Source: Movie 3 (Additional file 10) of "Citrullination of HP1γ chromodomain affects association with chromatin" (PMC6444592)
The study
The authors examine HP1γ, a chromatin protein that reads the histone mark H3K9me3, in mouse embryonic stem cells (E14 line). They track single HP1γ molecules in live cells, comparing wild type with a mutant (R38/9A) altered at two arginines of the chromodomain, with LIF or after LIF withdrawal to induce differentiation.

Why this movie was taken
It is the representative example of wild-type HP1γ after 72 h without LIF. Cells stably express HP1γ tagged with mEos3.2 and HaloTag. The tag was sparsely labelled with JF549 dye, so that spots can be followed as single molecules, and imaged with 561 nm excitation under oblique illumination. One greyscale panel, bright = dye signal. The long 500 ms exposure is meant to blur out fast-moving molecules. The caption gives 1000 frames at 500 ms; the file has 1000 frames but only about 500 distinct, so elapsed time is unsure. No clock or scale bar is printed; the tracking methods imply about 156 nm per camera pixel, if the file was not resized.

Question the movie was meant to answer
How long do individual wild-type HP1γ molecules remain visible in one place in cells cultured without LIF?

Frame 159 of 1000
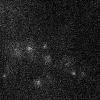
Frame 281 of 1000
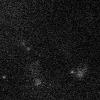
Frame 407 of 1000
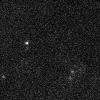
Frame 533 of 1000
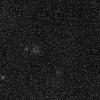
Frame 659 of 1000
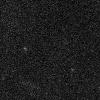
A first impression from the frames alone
Two compact HP1γ signals hold for minutes beside many visits of seconds. Seen: the left-edge site is compact for roughly 150-300 s and the left-of-centre site for roughly 210-420 s, in essentially every image, while most other spots last seconds. Established knowledge: cited FRAP for HP1γ at mouse heterochromatin half-recovers in about 7-11 s. Inference: a rare, very stable HP1γ state (dimer- or partner-supported, or multivalent) may exist in these cells without LIF. A tagged protein trapped in an immobile aggregate, or a free dye adsorbed somewhere that moves with the cell, could look the same.

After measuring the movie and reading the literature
Two HP1γ spots stay put for minutes
In one movie of differentiating mouse stem cells, two fluorescent HP1γ spots stay nearly still for about two and a half and three and a half minutes (if images are half a second apart) while most others last seconds, but no control shows whether they are bound to chromatin, so a special HP1γ state is untested.

The cause cannot be settled from these movies: there is no bleaching, dye-only, binding-dead or nuclear control. What can be settled is that the observation is correct, for 2 sites in 1 of 4 movies.

The left-edge spot is bright from frame 57 to about 645 and the left-of-centre spot from 57 to 903: 295 and 424 distinct images, about 147 and 212 s at 0.5 s each, double at 1 s. They are fitted in 99.7% and 95% of images, with longest misses of one and seven. The median track lasts 2 s, and random small windows are occupied 0.2% of the time.

That each is one molecule is inferred. The left spot ends in two steps. The centre spot ends in one, but its brightness varies almost threefold, a neighbour overlaps it, and the free tracker splits it. The two drift differently, so they are not both fixed to the same glass.

A last test went partly against a simple 'ordinary tail'. Under the paper's 10% class averaging 49-57 s, one 295-image stay is unremarkable (18-37% of simulated movies). Both stays together are rare: 0.3-1.8% at 0.5 s per image and essentially never at 1 s. If the centre site is two successive molecules, the pair is again unremarkable (9-28%). Without the two sites, this movie's slow time falls from about 100-111 to 19-22 images, although removing the longest tracks biases that fit. So these sites dominate the slow class in this one movie; whether that holds for the paper's pooled tracks was not tested.

No other movie has stays this long (0 of 3). All three have one of about 100 images or more: 121 in wild type with LIF, 154 in the mutant with LIF, and 109 in the mutant without LIF, which breaks up at a stricter threshold. These spots are often wider, and those in the mutant without LIF mostly move more, so they are imperfect matches. With one field per condition, no link to LIF or R38/R39 can be claimed.

I put known-class binding at about 40%, a dye or protein trapped off chromatin at 30%, a separate stable state at about 12-15%, and site re-use at 13%. Bulk FRAP half-times of 7-11 s do not exclude a few long-lived molecules.

The nearest precedent opened is PRC1 in mouse ES cells, where HaloTag molecules persisted 100 s or more and H2B showed that bleaching set the limit. What is new is only two such signals for tagged HP1γ.

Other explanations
(1) Not chromatin-bound: dye or tagged protein in an aggregate, vesicle, membrane or on glass, about 30%. For: the two sites are outliers in this movie; the left one is 3 px from the crop edge with no nuclear outline; in R38/9A +LIF the long spots lie lower left of the bright central haze. Against: flux is ordinary; the sites drift differently, so they are not both on the same rigid glass, though one could be.
(2) A separate, minutes-long HP1γ state, about 15%. For: same outlier result. Against: 2 sites in one field; stays of 109-154 images also in R38/9A and +LIF; no bleaching or binding control; nothing tests dimers, partners or multivalency.
(3) Re-use of one site by successive molecules, about 13%. For: centre flux varies 315-910, tracker splits it, neighbours come and go; the split reading makes the lengths unremarkable (P 0.09-0.28). Against: longest miss 7 images (centre), 1 (left).
(4) Tracking, display or repeated-frame artefact, under 2%.
FRAP half-times describe the bulk; a few long-lived molecules would barely show, so the contrast is no contradiction (inference).

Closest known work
Nearest, opened: PMC7873255. PRC1 in mouse ES cells by HaloTag tracking at 2 Hz, 0.5 s exposure; a single RING1B molecule visible 100 s, some for hundreds of seconds at 30 s intervals; H2B shows bleaching limits the estimate. Same kind of observation, different protein, with the bleaching control missing here. What is left as new: two such long signals for tagged HP1γ in one field.
PMC6444592 (source, opened): same data; a 49 s class, no individual minutes-long stay described.
PMC2701926 (opened): GFP-HP1γ FRAP in L929 heterochromatin, half-time about 11.2 s (serum-starved) and 7.1 s (nocodazole); bulk value, source of the 7-11 s.
PMC11472046 (opened): fission yeast Swi6 about 2.2 s and Chp2 3.85 s, corrected for bleaching with dark intervals; no minutes-long state in passages read.
PMC5482060 (opened): steroid receptors; sampling and bleaching biases in dwell times.
PMC6037474 (abstract only): TBP bound for minutes on mitotic chromosomes in mouse ES cells.

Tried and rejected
Frame repeats. Random-window negative control. Both spots on glass (drifts differ). First follower jumped to the bright neighbour at 401-520 and its left start (82,4) missed the spot until frame 331; replaced. The linker splits the centre site, so '3 tracks of 100 images or more' is 2 sites. Withdrawn after a further test: that the pair is an ordinary tail with only a mild excess, and that residual motion matches long spots in all movies. The pair has joint P 0.003-0.018 at tau 49-57 s if the centre is one molecule; R38/9A -LIF long spots mostly move more (0.003-0.064 µm²) than those in the other movies (up to 0.0135 for spots outside the bright blobs and the main movie's 46,45 spot, which is 0.017). Long spots in the other movies are often wider (sigma 1.1-1.8 px) than these two (about 1.0), so they may not be the same kind of signal. Condition comparison by count was rejected (one field each, different noise). Eight searches showed no mammalian HP1γ minutes-long single-molecule state.

